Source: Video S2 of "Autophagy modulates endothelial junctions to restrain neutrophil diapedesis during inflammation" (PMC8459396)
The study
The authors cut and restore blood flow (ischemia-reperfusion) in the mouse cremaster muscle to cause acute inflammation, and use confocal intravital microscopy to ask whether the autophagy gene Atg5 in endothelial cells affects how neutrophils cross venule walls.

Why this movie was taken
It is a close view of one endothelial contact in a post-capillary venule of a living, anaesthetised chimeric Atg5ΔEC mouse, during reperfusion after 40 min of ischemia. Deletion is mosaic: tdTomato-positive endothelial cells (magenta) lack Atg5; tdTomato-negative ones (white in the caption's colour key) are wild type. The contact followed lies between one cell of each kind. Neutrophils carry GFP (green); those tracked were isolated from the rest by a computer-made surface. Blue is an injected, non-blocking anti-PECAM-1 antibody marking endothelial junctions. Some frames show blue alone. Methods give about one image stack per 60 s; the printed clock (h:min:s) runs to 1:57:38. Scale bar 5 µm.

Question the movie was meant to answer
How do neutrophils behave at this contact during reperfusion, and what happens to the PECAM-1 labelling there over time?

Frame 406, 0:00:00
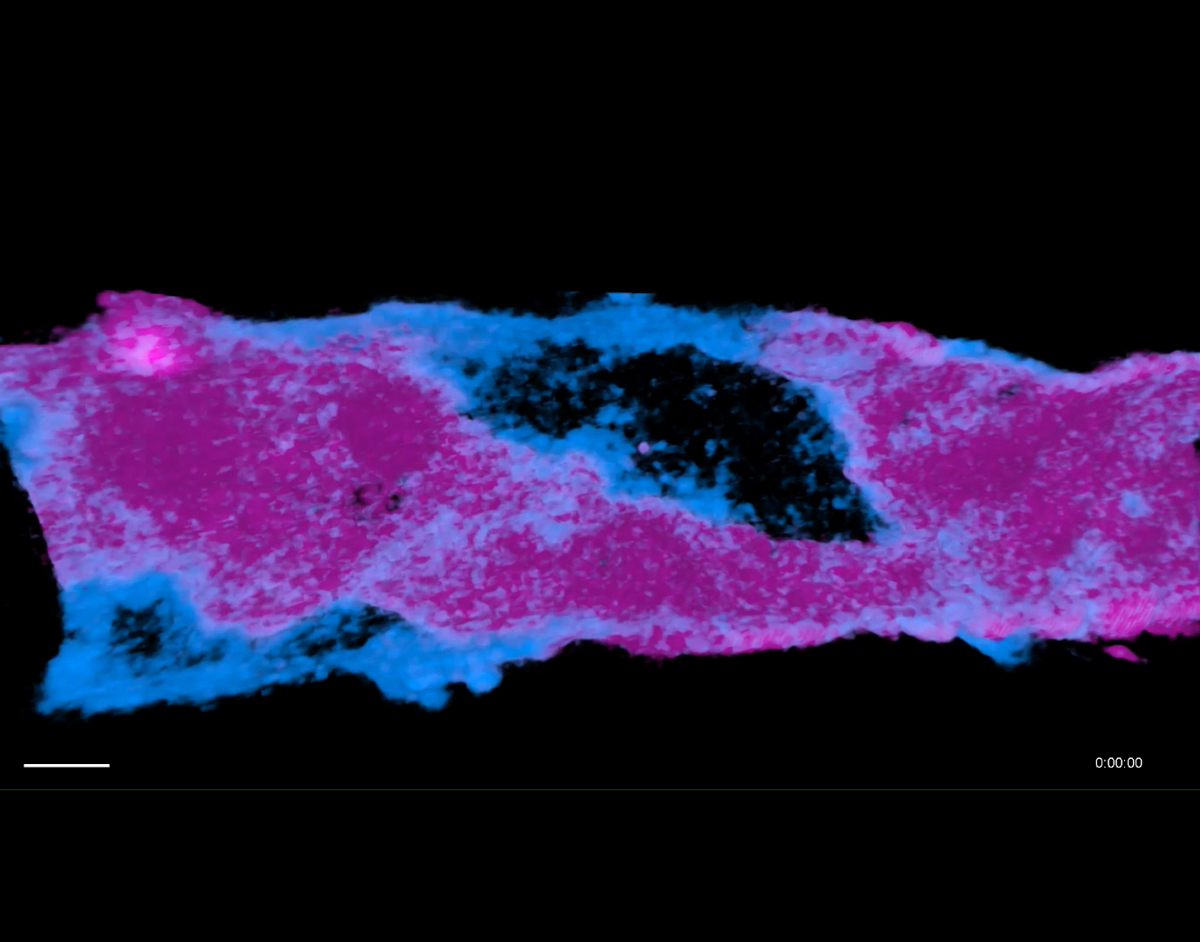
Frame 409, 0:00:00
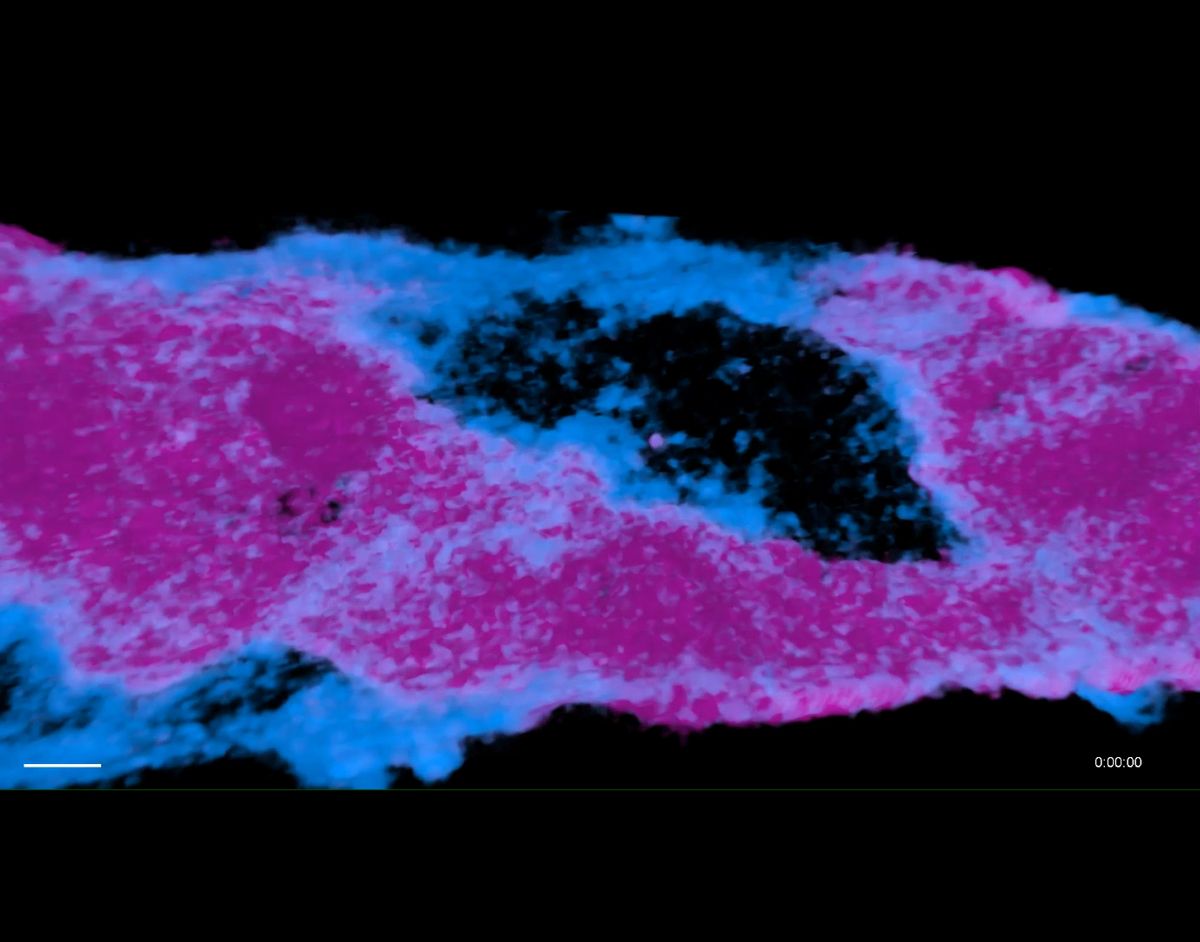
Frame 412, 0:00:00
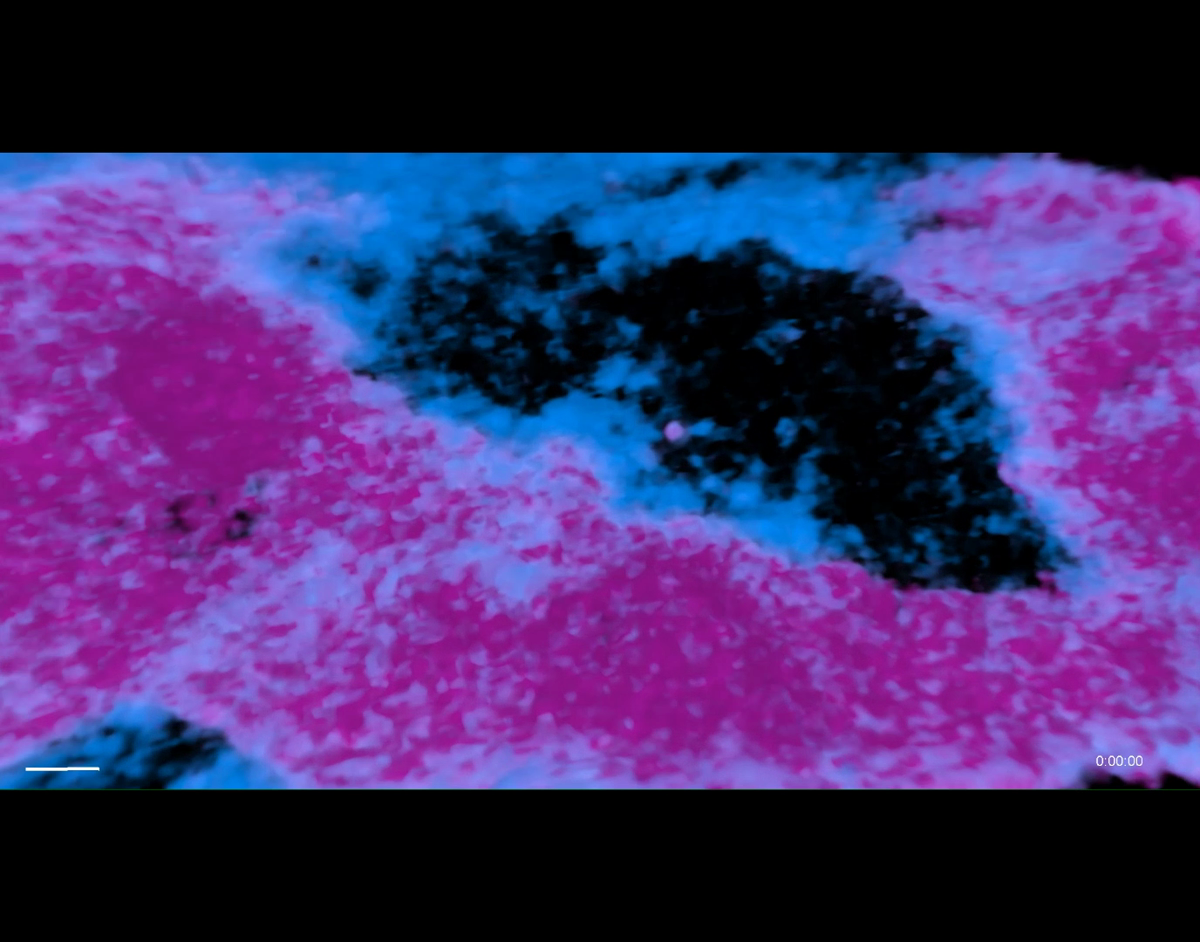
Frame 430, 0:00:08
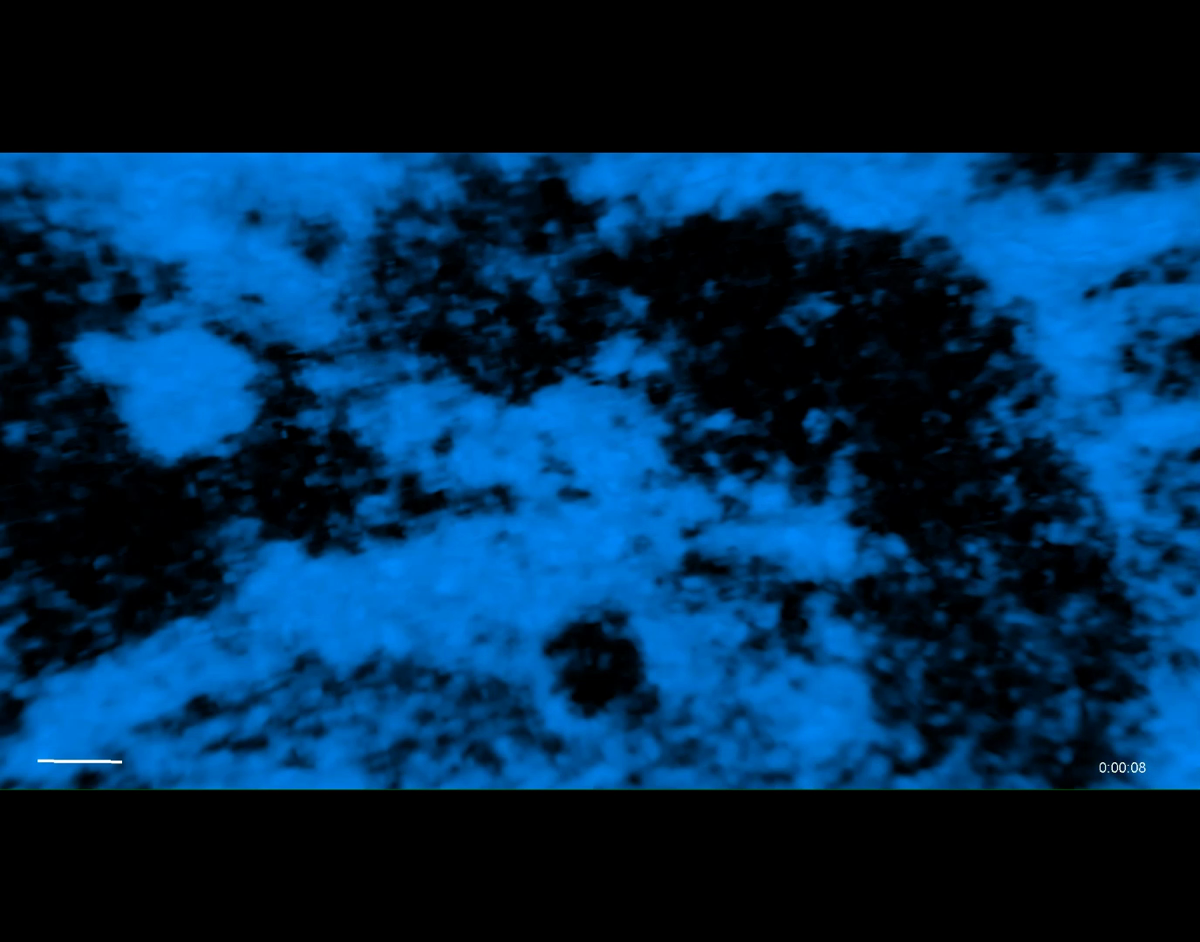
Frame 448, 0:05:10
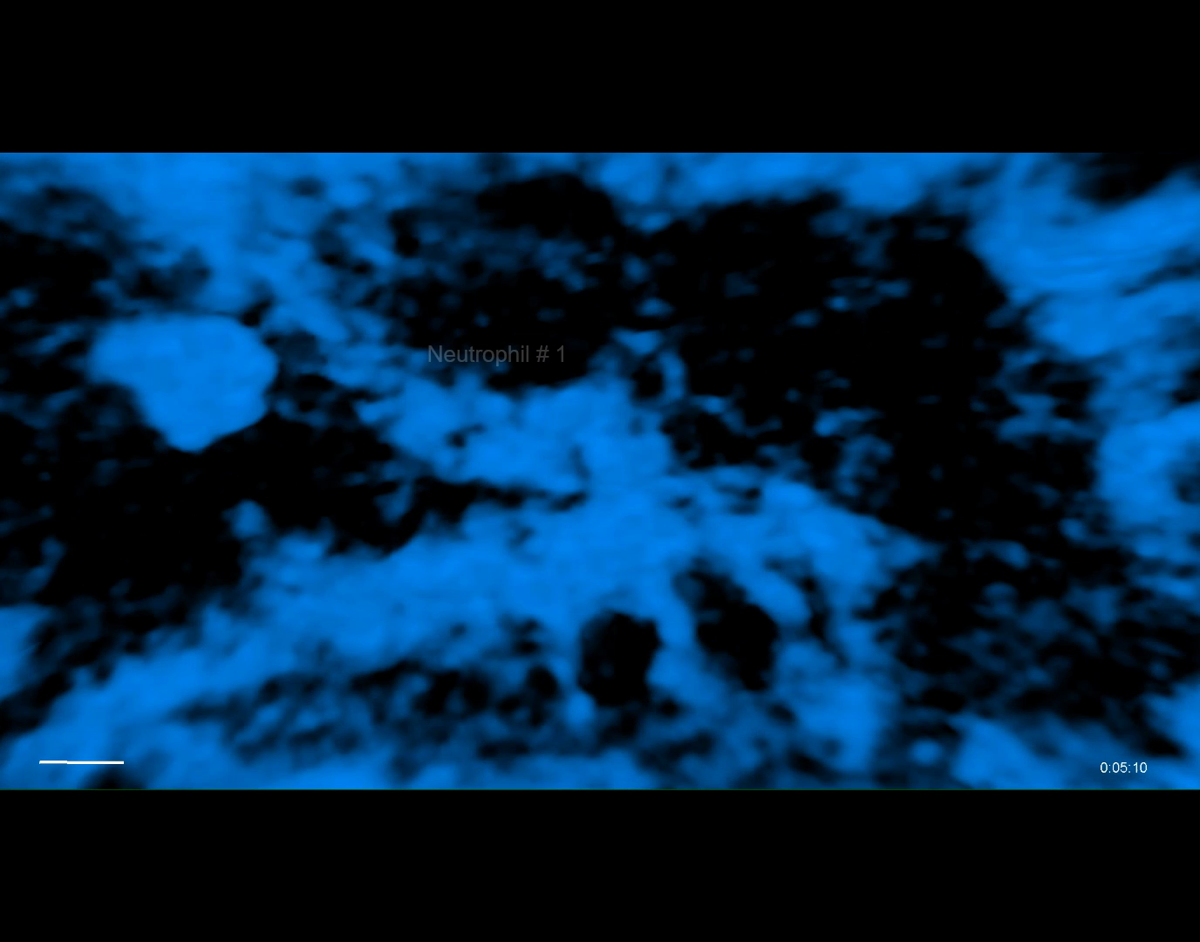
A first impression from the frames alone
An Atg5-deficient junction regains continuous PECAM-1 within about two minutes, unlike the tracked site nearby. Seen: the band, which the merged view places between tdTomato-positive cells, is interrupted at about 3 min. By 0:05:10 it is continuous again where the gap began, and a rounded PECAM-poor area about 5 by 7 µm lies to one side. The tracked site only micrometres away is found open in every unobstructed stack from 0:22:16 to 1:57:38. Inference: if this was a real break, loss of Atg5 in both partners does not prevent PECAM-1 from returning quickly, so persistence at the tracked site needs something local, such as repeated neutrophil passage, a three-cell corner, or damage to basement membrane or pericytes beneath. Alternatively, a hidden leukocyte first sat over the band and then moved off it.

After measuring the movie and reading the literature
Shifting dark patch misread as a resealed junction
In one movie, a notch in the junction stain at three minutes lies beside a wild-type cell and probably shifted into the neighbouring Atg5-deficient cell and grew, while the contact between two Atg5-deficient cells showed no break in any of the six image stacks from the first five minutes.

First, what could not be tested. There are no optical sections, untracked neutrophils are not displayed, and tdTomato is shown only at time zero. All counts come from one contact in one movie.

The proposal was that a junction between two Atg5-deficient cells broke at about three minutes and regained PECAM-1 by five. A notch is there: at 3:09 about 10 µm2 goes dark, and the site rises from 30 to 94 grey levels by 5:10, back to its earlier, already patchy level of 85-105.

The notch is not on the contact named. With the tdTomato outline laid over the blue frames, it lies on average 3 µm inside the magenta cell from the wild-type edge, right of the three-cell corner. The contact between two Atg5-deficient cells is the diagonal band to the left. It was broken in 0 of 6 stacks from 0:08 to 5:10, whichever of four corridor widths was used. Later it weakens: its lowest level is 85 at the last stack, so I claim nothing beyond the first minutes. The mixed border is thinned at 3:09, but whether it is cut depends on the corridor (55, 80 or 125).

Nor does the dark patch clearly close. Dark bodies overlap in 7 of 7 successive steps while area grows from about 10 to 35 µm2. The 3.4 µm shift between 3:09 and 4:09 exceeds local drift of at most about 0.6 µm. The rounded area 'to one side' is most simply the notch having moved. A similar hole was already in that cell at 0:08.

Two measurements go against this. Overlap is weakest (0.55-0.62) at exactly the step that matters, so an old notch refilling while a new hole opened beside it is not excluded. And only 8 of 56 newly dark patches in the early stacks refilled within two steps, so the refilling is not mere flicker. I therefore lower the shifting-patch reading to about 70%. Neither result rescues the claim about two Atg5-deficient cells, which fails on location and continuity.

The cause is untested. A hidden leukocyte is plausible; Fig S3C shows a hole in an Atg5-deficient cell body among many neutrophils.

The general point is already in the source: transient pores between two Atg5-deficient cells (Video S1), measured closing pores (Fig 3H), and the persistent mixed pore (Video S2). Resealing of endothelial gaps is known elsewhere. Nothing new is established.

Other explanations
1. Hidden leukocyte, as a cause within the best explanation, about 40%. For: only tracked neutrophils are displayed; Fig S3C shows a hole in an Atg5-deficient cell body in a venule with many neutrophils. Against: no GFP can be seen; persistence of tens of minutes is long for one crossing. Untested.

2. Fluctuation of a weakly stained fringe plus an independent new hole beside it, about 15%. For: the site was already 85-105; overlap at the first step only 0.55-0.62. Against: only 8 of 56 new dark patches refill within two stacks, and the enlarging body is coherent.

3. Real brief break and reseal at the mixed WT/Atg5 border, about 10%. For: level 55 then 185 with a narrow corridor; refilling is uncommon by chance. Against: 125 with the wider corridor; the dark body does not vanish; the notch centre is inside the magenta cell.

4. Break and reseal between two Atg5-deficient cells, as proposed, about 2-3%. Against: location, and 0 of 6 stacks broken at any of four widths.

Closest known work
PMC8459396 (opened; source, nearest): transient neutrophil-linked pores at Atg5/Atg5 contacts and a persistent pore at this mixed contact; differs only in not mentioning this notch. What is left as new: nothing established; only an unexplained patch in one movie.
PMC4737874 (opened, passages): pores close directly behind leukocytes through RhoA and actomyosin; no Atg5.
PMC12454053 (opened, passages): lamellipodia close VE-cadherin gaps in cultured endothelium; same kind of gap and closure without Atg5.
PMC5031128 (opened, passages): review of gap opening and sealing.
PMC11196655 (opened, passages): transcellular pores in cremaster and omental venules.
PMC10503216 (search result only, not opened): diapedesis hotspots and ICAM-2.

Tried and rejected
Drift as the cause of the shift: 0.3-0.6 µm against 3.4 µm. Repeated frames counted as separate times. Misregistration of the merged and blue views: below 0.5 px. A narrow corridor revealing a break in the Atg5/Atg5 band: none at 15-60 px. My earlier argument that the notch is unexceptional because similar patches darken everywhere: weakened, since only 8 of 56 refill. Tracked pore: hole near x570, y470 found in most unobstructed stacks, but my filter returned none in 6 (883, 1057, 1113, 1135, 1141, 1147), so 'open in every stack' rests on the caption, not on my measure. Late weakening of both bands not pursued: drift, label fading and green cover not controlled.

